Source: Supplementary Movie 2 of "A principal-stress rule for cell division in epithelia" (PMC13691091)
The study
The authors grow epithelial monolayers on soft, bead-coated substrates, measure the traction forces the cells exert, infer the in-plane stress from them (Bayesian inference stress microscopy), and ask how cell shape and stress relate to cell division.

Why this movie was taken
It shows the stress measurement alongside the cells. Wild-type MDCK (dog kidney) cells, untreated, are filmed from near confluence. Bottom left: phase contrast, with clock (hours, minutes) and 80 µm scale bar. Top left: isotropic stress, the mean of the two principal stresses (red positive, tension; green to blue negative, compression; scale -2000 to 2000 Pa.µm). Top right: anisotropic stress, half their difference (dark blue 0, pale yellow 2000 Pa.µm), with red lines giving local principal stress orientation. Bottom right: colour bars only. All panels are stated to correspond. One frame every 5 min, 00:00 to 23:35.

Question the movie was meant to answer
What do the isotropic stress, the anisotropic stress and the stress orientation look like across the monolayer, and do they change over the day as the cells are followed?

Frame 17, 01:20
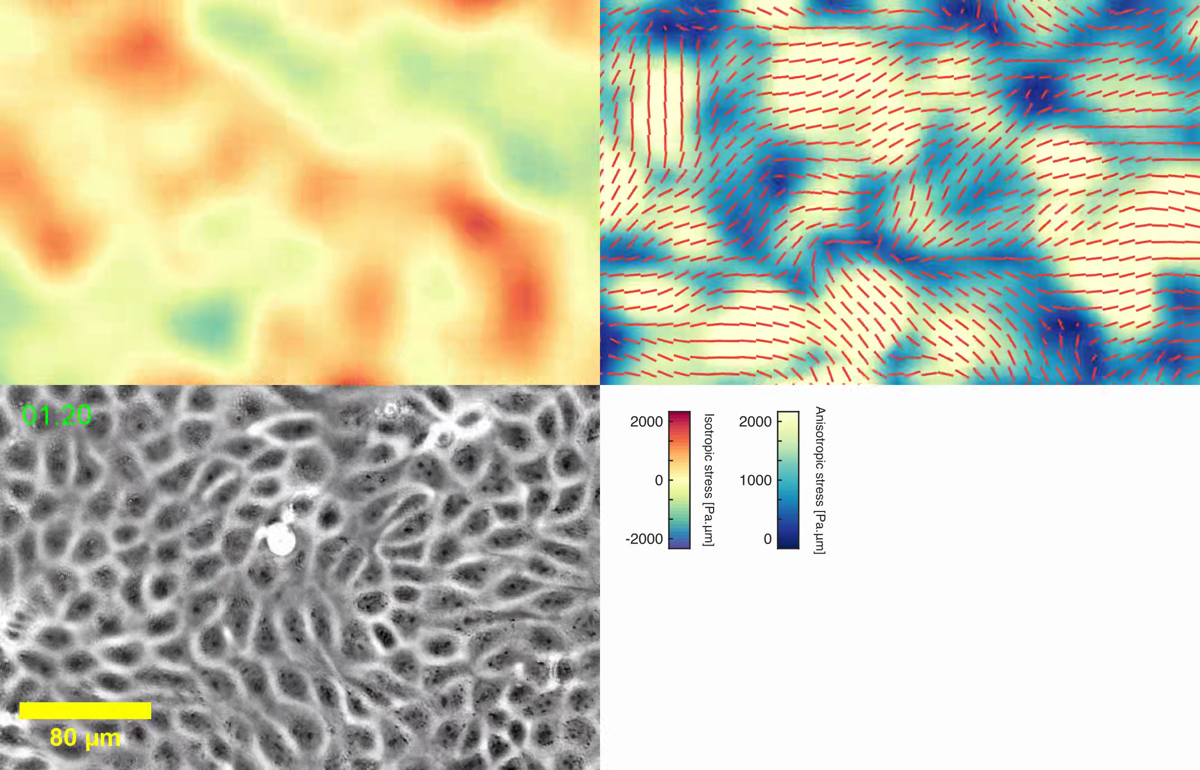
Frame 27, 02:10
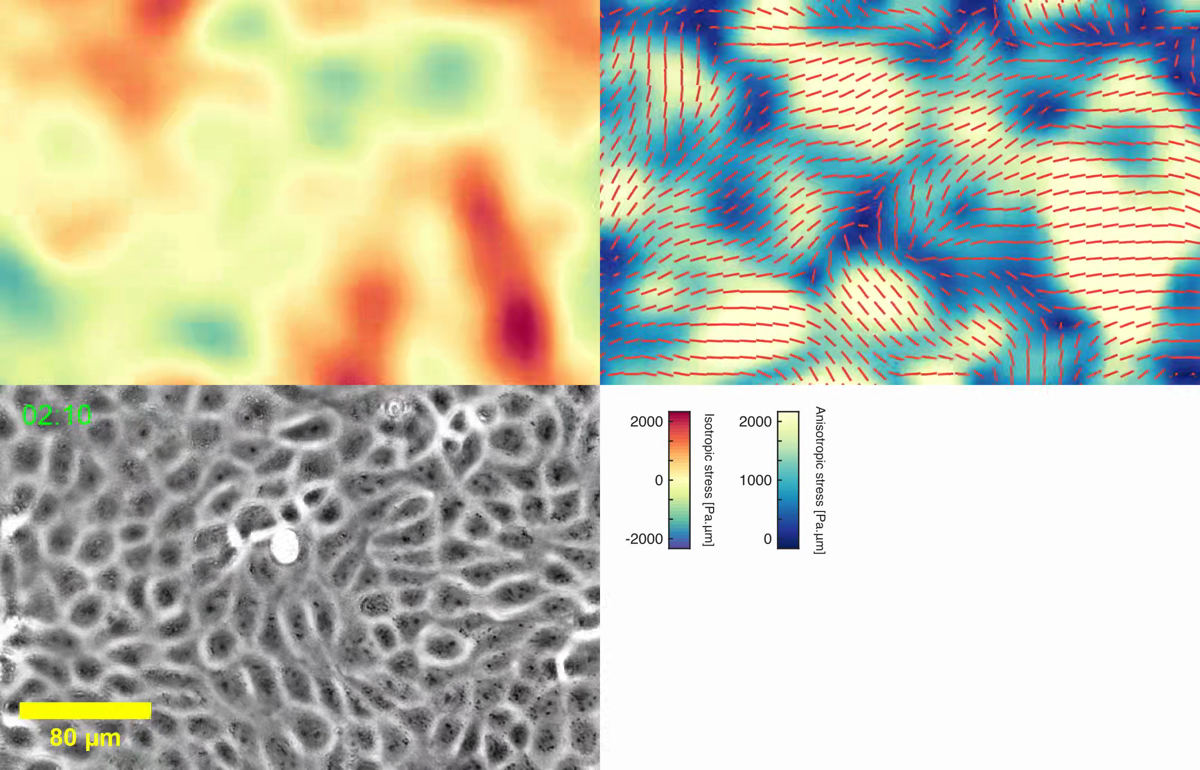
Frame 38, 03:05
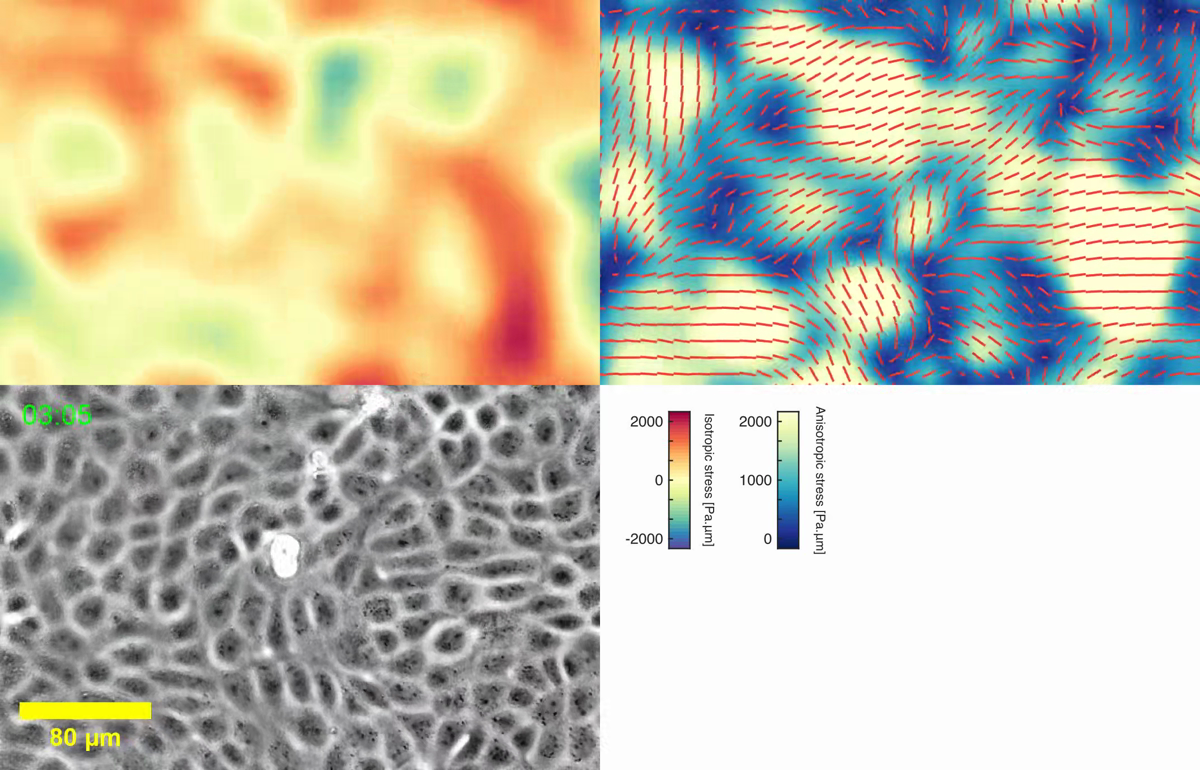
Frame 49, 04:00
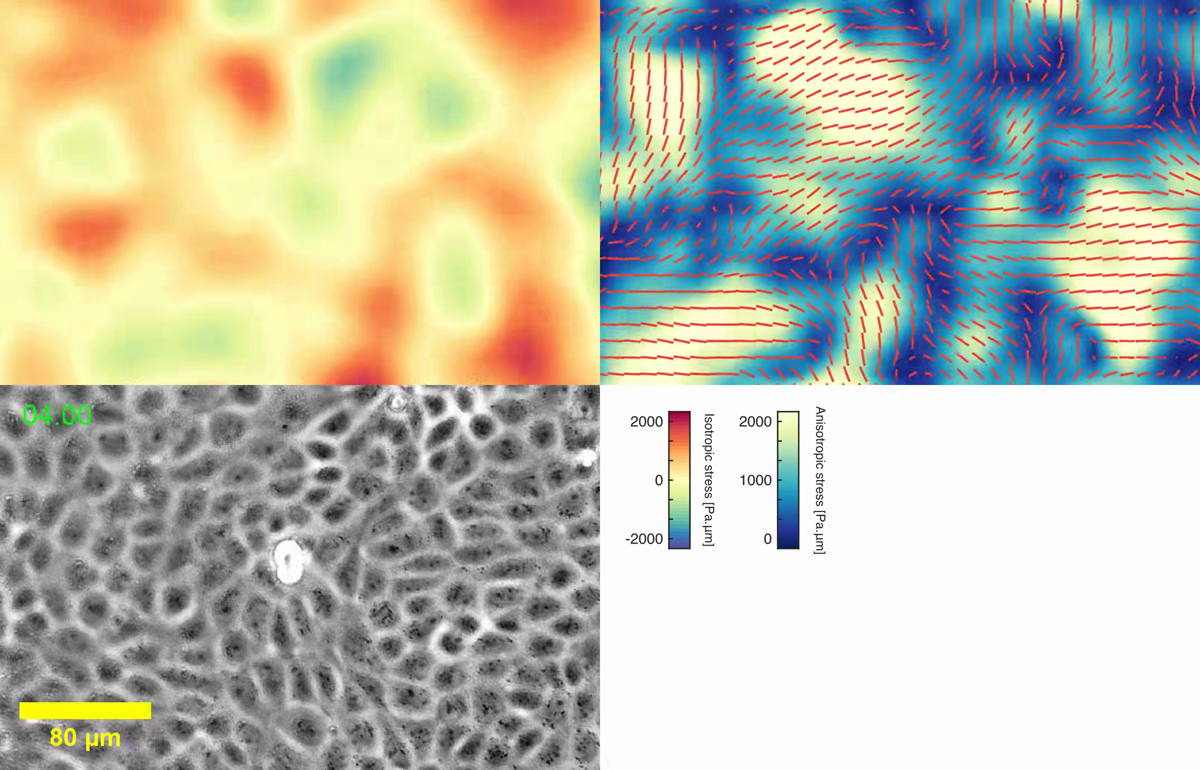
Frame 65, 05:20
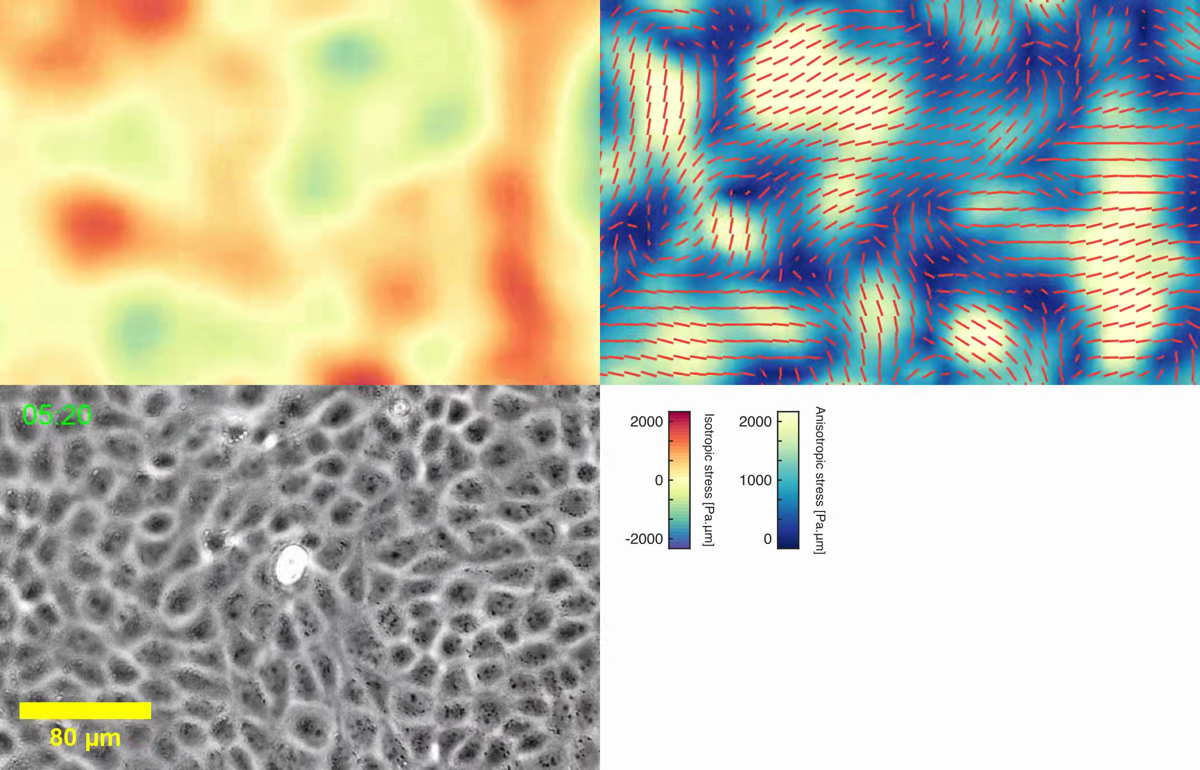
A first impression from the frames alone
Dividing cells leave a local stress sink that overshoots into compression. The earlier measurements put local isotropic stress about 130 Pa·µm above the field mean 15 minutes before the split and about 170 below it half an hour after. Stress fell at 40 of 46 sites, and the fall faded about 50 µm away. Because stress ends below the mean, simple loss of a tension peak does not explain it. The drop begins as the daughters separate, so the likely causes are release of substrate and neighbour contacts, followed by two cells sharing one cell's space. Tension before the split could promote division or could itself come from mitotic rounding.

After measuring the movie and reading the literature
Tension drops around dividing cells, then recovers
When a cell in this sheet splits in two, the tension around it usually falls within about 20 minutes, at most sites into mild local compression, and recovers over about two hours; the source paper already reports the shift from tension towards compression.

What could not be tested comes first: no supplied movie blocks division, shows the beads or marks adhesions, so the cause of this effect stays inferred. One of the two repeat movies also failed to show it.

What is seen is clear. An MDCK cell about to divide tends to sit in a patch under tension, and when the furrow appears that tension falls. Decoding the stress panel and aligning 71 divisions picked from phase contrast alone, I found a fall at 60 of 70 sites from 15 min before to 30 min after the furrow, averaging 381 Pa.um. Non-dividing places matched for earlier stress fell by 53; events exceeded their controls in 61 of 69. Distance to the field edge made no difference, and the effect faded by 50 um.

The overshoot needs narrowing. In absolute terms the mean goes from +335 to -101, but only 40 of 69 sites pass from tension to compression; 20 remain tense. Nor is there a brief tension peak before the split: tension is raised for at least three hours. Stress rises again by 150 min in 47 of 64. The absolute drop shrinks late in the movie, but not relative to the field's own variation.

The drop is centred about 20 um below the dividing cells throughout the field and the movie, yet on the cell in the keratinocyte movie. I infer, without a fiducial, that the panels of Movie 2 are slightly out of register. Correcting this gives 64 of 66 sites exceeding controls, though recentring favours the effect by construction.

Keratinocytes repeat the fall (37 of 43); MCF10A do not in my sample (19 of 33), where the paper's own pooled change is small.

Lost tension plus transient pushing by the separating daughters is the best reading. Falls at sites already below the mean (10 of 14) favour pushing; sites that stay tense need only relaxation. MDCK cells push outward in mitosis (PMC4696517), but that concerns rounding.

The finding is not new. The source paper plots isotropic stress around 1672 divisions against random positions (Fig. 4b,c, read by caption and text because the figure is unavailable), says that cytokinesis generates compression, and shows the principal stresses falling (Fig. S10) and keratinocytes swinging into compression (Fig. S13). Its blocking experiments concern tissue-average anisotropic stress (Fig. S12). What remains is the later recovery, in one field, and a caution about panel alignment.

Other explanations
1. Regression to the mean: matched controls fall only 53, or 91 recentred. About 2% as main cause.
2. Loss of tension only: 40 of 69 sites go negative and 10 of 14 below-mean sites fall; but 20 of 69 stay tense and fit it. About 25%.
3. Lasting crowding by two cells: 47 of 64 recover by +150 min, against; 17 of 64 do not. About 10%.
4. Artefact of bead optics or of smoothing in traction and BISM inference: timed to furrowing and outlasting the rounded stage, seen in a second line; not directly testable without beads. Smoothing (32-pixel windows) limits the radius. About 5% for the effect itself.
5. Field edge: equal far from the edge, 40 of 45 fell. Under 2%.
6. Panel offset: the stress panel of Movie 2 seems shifted about 20 um from phase contrast, not in Movie 7. A shift constant in image coordinates suggests display or cropping mismatch, about 85%, inferred; not confirmed with a fiducial. It dilutes the effect and does not create it.

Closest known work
PMC13691091 (source; opened): same cells, same inference, same event-aligned isotropic stress with random controls. Left as new: only the later recovery in one field, and the apparent panel offset of this movie file. PMC4696517 (opened in passages): mitotic MDCK cells push outward on micropillars while rounding; a similar loading of surroundings, but before division and with no monolayer stress. PMC6381790 and PMC11165716 (search listing only, not opened): stress cues or orients division. Other searches gave no aligned stress time course after division.

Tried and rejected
Amplitude falling as the sheet densifies: withdrawn, it vanishes after dividing by field SD and recentring. Compression after every division: rejected, 40 of 69. Pre-division peak: rejected, change from -60 to -15 min is slight. Anisotropic stress at the nominal site: weak (+46 to -57); clear only after recentring on the isotropic drop (56 of 66, -296+/-38), so conditional on the offset. Neighbour ring of tension: only about +30. MCF10A repeat: failed. Flow tracking made no difference. First detection run gave no output and was redone. Extrusions, text overlap and duplicates were excluded by eye, by one observer.

